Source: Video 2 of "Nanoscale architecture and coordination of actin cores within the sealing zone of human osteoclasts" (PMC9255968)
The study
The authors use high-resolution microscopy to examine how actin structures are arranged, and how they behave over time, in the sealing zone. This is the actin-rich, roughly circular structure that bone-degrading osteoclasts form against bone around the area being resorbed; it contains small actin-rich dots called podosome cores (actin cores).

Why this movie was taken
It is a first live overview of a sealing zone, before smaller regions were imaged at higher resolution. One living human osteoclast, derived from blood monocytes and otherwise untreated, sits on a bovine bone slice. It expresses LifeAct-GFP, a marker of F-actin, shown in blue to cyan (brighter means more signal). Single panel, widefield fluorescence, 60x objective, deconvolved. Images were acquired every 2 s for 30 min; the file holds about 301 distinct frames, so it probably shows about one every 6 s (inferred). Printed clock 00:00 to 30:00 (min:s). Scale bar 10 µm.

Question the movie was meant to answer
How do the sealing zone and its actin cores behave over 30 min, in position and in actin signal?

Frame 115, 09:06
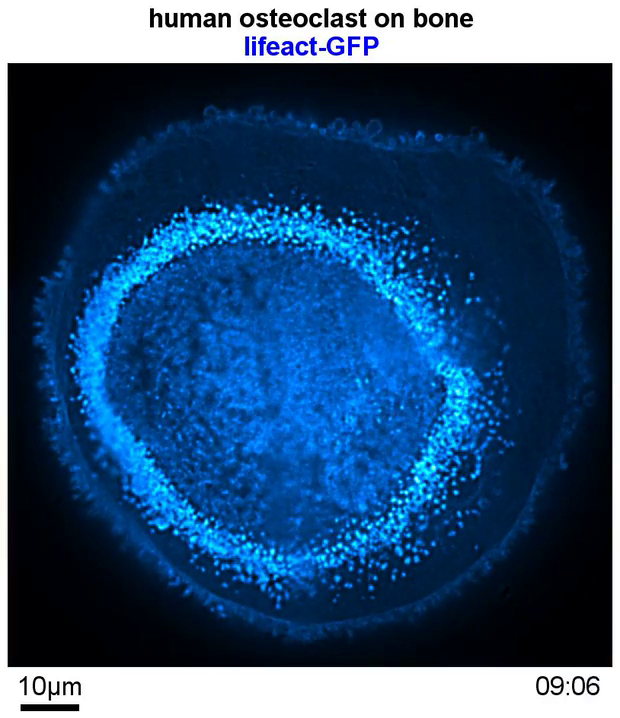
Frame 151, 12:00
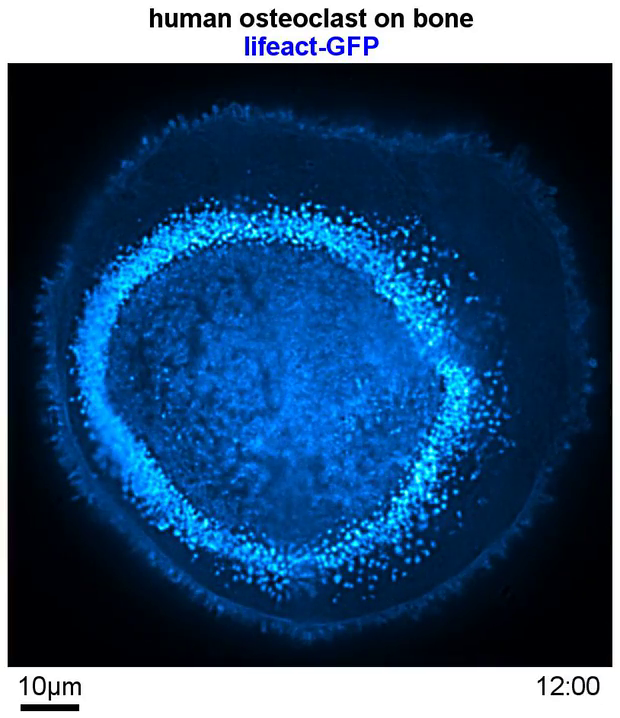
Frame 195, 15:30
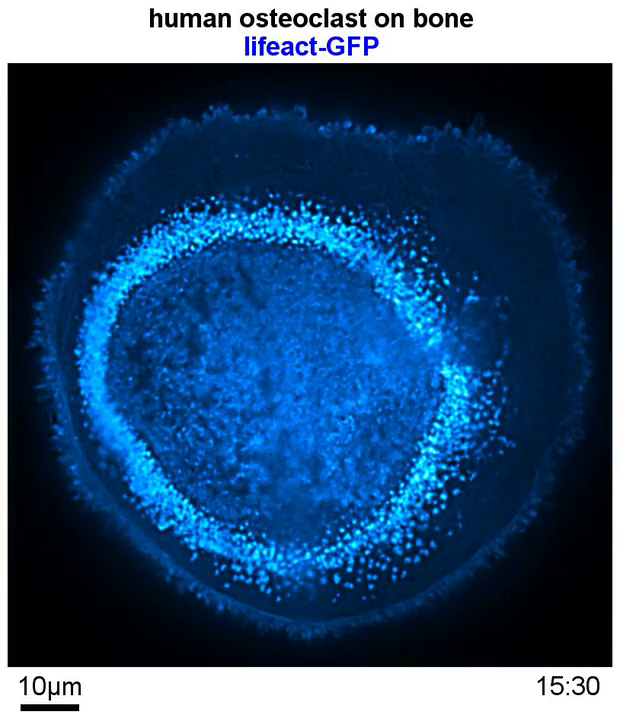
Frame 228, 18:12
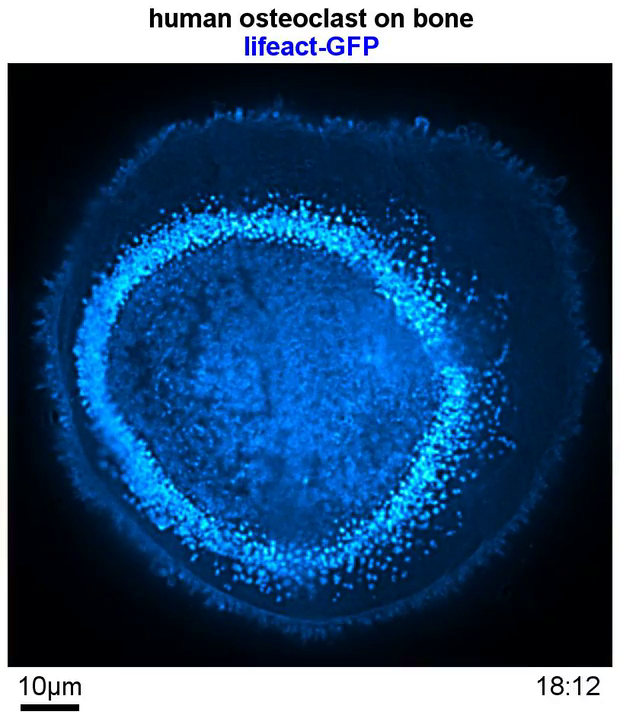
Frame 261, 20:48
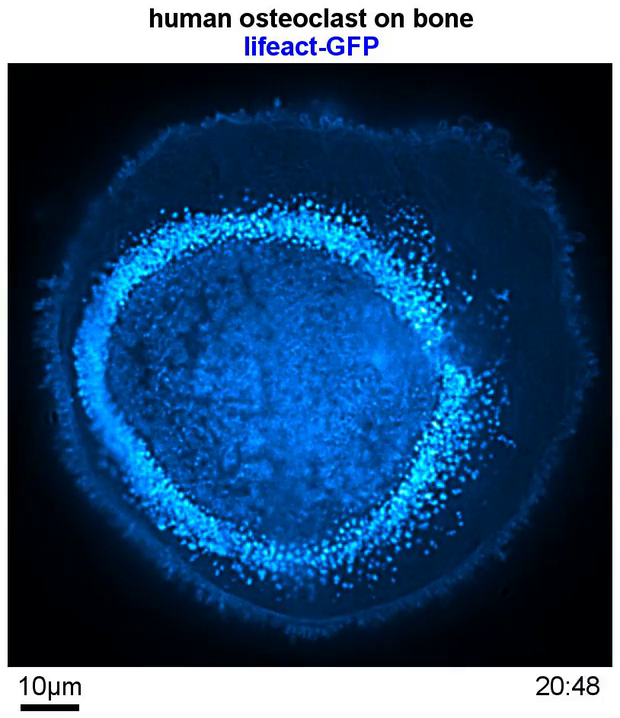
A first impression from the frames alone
Straight F-actin bundles span a weak stretch of belt before cores fill it. Seen: a single dim row of cores is joined from about 09:06 by filaments fanning from a rosette of cores. These become a few straight bundles, the longest about 4 µm, which shorten or break into dots by 15:30. Several rows of cores occupy the stretch by 18:12 and remain to the end. Known: filaments parallel to the substrate connect podosomes in sealing zones. Inference: the bundles may guide core assembly or bring the segments together under tension, so a seal defect could be repaired by cables first and cores second. There is one such event, and the order does not prove cause.

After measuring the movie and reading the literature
Actin strands briefly join existing actin dots
In one bone-resorbing cell, a thin stretch of the actin seal briefly turned from dots to straight strands and back, and along the one strand we traced in detail the dots had been there before the strand, so it did not simply come first.

This is one event in one cell. No z-stack, second marker or second gap exists here, so cause, height and identity of the strands are untested.

The sealing zone is a ring of actin cores tied together by lateral filaments. The first reader saw straight strands bridge a thin lower stretch before cores filled it, and suggested that cables guide repair.

The strands are there. From about 6 min the stretch loses its dotted look, filaments fan out from a rosette of elongated cores, and one or two straight strands stand out until about 14.5 min; by 15-16 min they are dots. Lengths near 4 µm fit. Local texture and radial order rise and fall with them, though other places score as high or nearly so. Drift, bleaching and whole-belt focus do not explain the timing.

The order fails for the one strand traced with numbers. Three dots lie along its path at the start. Between 6 and 14 min mean signal rises and the profile flattens, though the outer dot stays prominent. By 21-24 min three dots lie within about 0.15 µm of the first three. Profiles before and after correlate at 0.96, reached by 0.6% of random belt lines, but I chose the line by eye. The return is not clean: at 14-16.5 min the middle dot shows as two shifted dots. The lower strand, judged by eye, gives way to a bright core near an earlier dim blob.

Filling is partly supported. Round spots rise as the strands end, which favours the reader, but a breaking strand gives the same count. The stretch was never empty, and fine contrast passes its starting value only after 21 min.

My best account, about even odds, is a local, reversible prominence of lateral actin between existing cores. Such filaments are reported in the source paper and in PMC1779809. The main rival is height: another sealing zone in this paper spans about 2 µm of relief, and this movie is one plane. A small rise or tilt could bring upper filaments into view. Late loss of contrast at the lower left, while the stretch sharpens, shows focus may shift locally.

The paper uses this cell for core stability and oscillation, with its line drawn elsewhere. The other movies are too short or fixed. What remains as new is only the timing of one episode. A z-stack time series with myosin IIA would decide between bundling and change of height.

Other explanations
1. Local change of height, tilt or focus, about 35%, possibly acting together with the first. FOR: Video 1 and Figure 2C' show about 2 µm of relief in a sealing zone; at the start this stretch has lower contrast (0.21 against 0.25 and 0.30) but only 8-18% less mean signal than its flanks; objects round the rosette look radially elongated together (by eye); lower-left belt contrast falls (0.082 to 0.061) while the stretch sharpens late. AGAINST: no global focus change; signal along the strand rises.
2. Cables first, guiding new cores (the reader's), about 10%. FOR: round spots rise as strands end; a bright core near (310,573) follows the lower strand; the middle dot returns shifted at first. AGAINST: upper-strand cores pre-exist; a dim blob lay near (310,573) at 0 min; break-up of a strand gives the same count rise; fine contrast rises only after 21 min. No gap without strands was available to compare.
3. Deconvolution joining unresolved cores, about 5% alone. FOR: 30 iterations with a theoretical PSF. AGAINST: strands last tens of frames and end locally.

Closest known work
Nearest: PMC1779809 (opened, passages): SEM of sealing zones with many actin fibres linking neighbouring cores, and live GFP-actin on bone showing rapid reorganisation. Same: cores joined by lateral actin. Left as new: only the timing of one dots-strands-dots episode.
PMC3230604 (opened, passages): sealing-zone arrest and fusion on patterned surfaces, with proposed tension through lateral filaments. Differs: artificial barriers; no strand event in the passages read.
PMC6858452 (opened, passages): dorsal interpodosomal filaments crosslinked by myosin IIA about 470 nm up, in dendritic cells; a possible identity, untested here.
PMC5550915 (opened, passages): actin bundles with myosin IIA beside the zipper-like structure of fusing osteoclasts; differs, cell-cell contact.
PMC5979552 (opened, passages): review naming interconnected F-actin cables in collective behaviour.
PMC5062568 (abstract only): actomyosin-dependent flow in podosome clusters.

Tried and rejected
Ridge detection across the cell did not single out the stretch. Radial alignment: clear in time here, but eight other centres score higher. Whole-stretch before/after correlation (0.39-0.43) is within the control range, 0.11-0.62. Dots-line-dots profiles occur on 54 of 3,000 random lines, median before/after correlation 0.47, so the sequence alone is not unique. The strand line was chosen by eye, so its 0.6% rank is descriptive. Right weak point: counts fluctuate without a clear rise until the end, so no second fill event. Null test crashed once and was rerun. My first draft said there was no step in spot number as strands end; checks do show a rise, and this is now corrected.

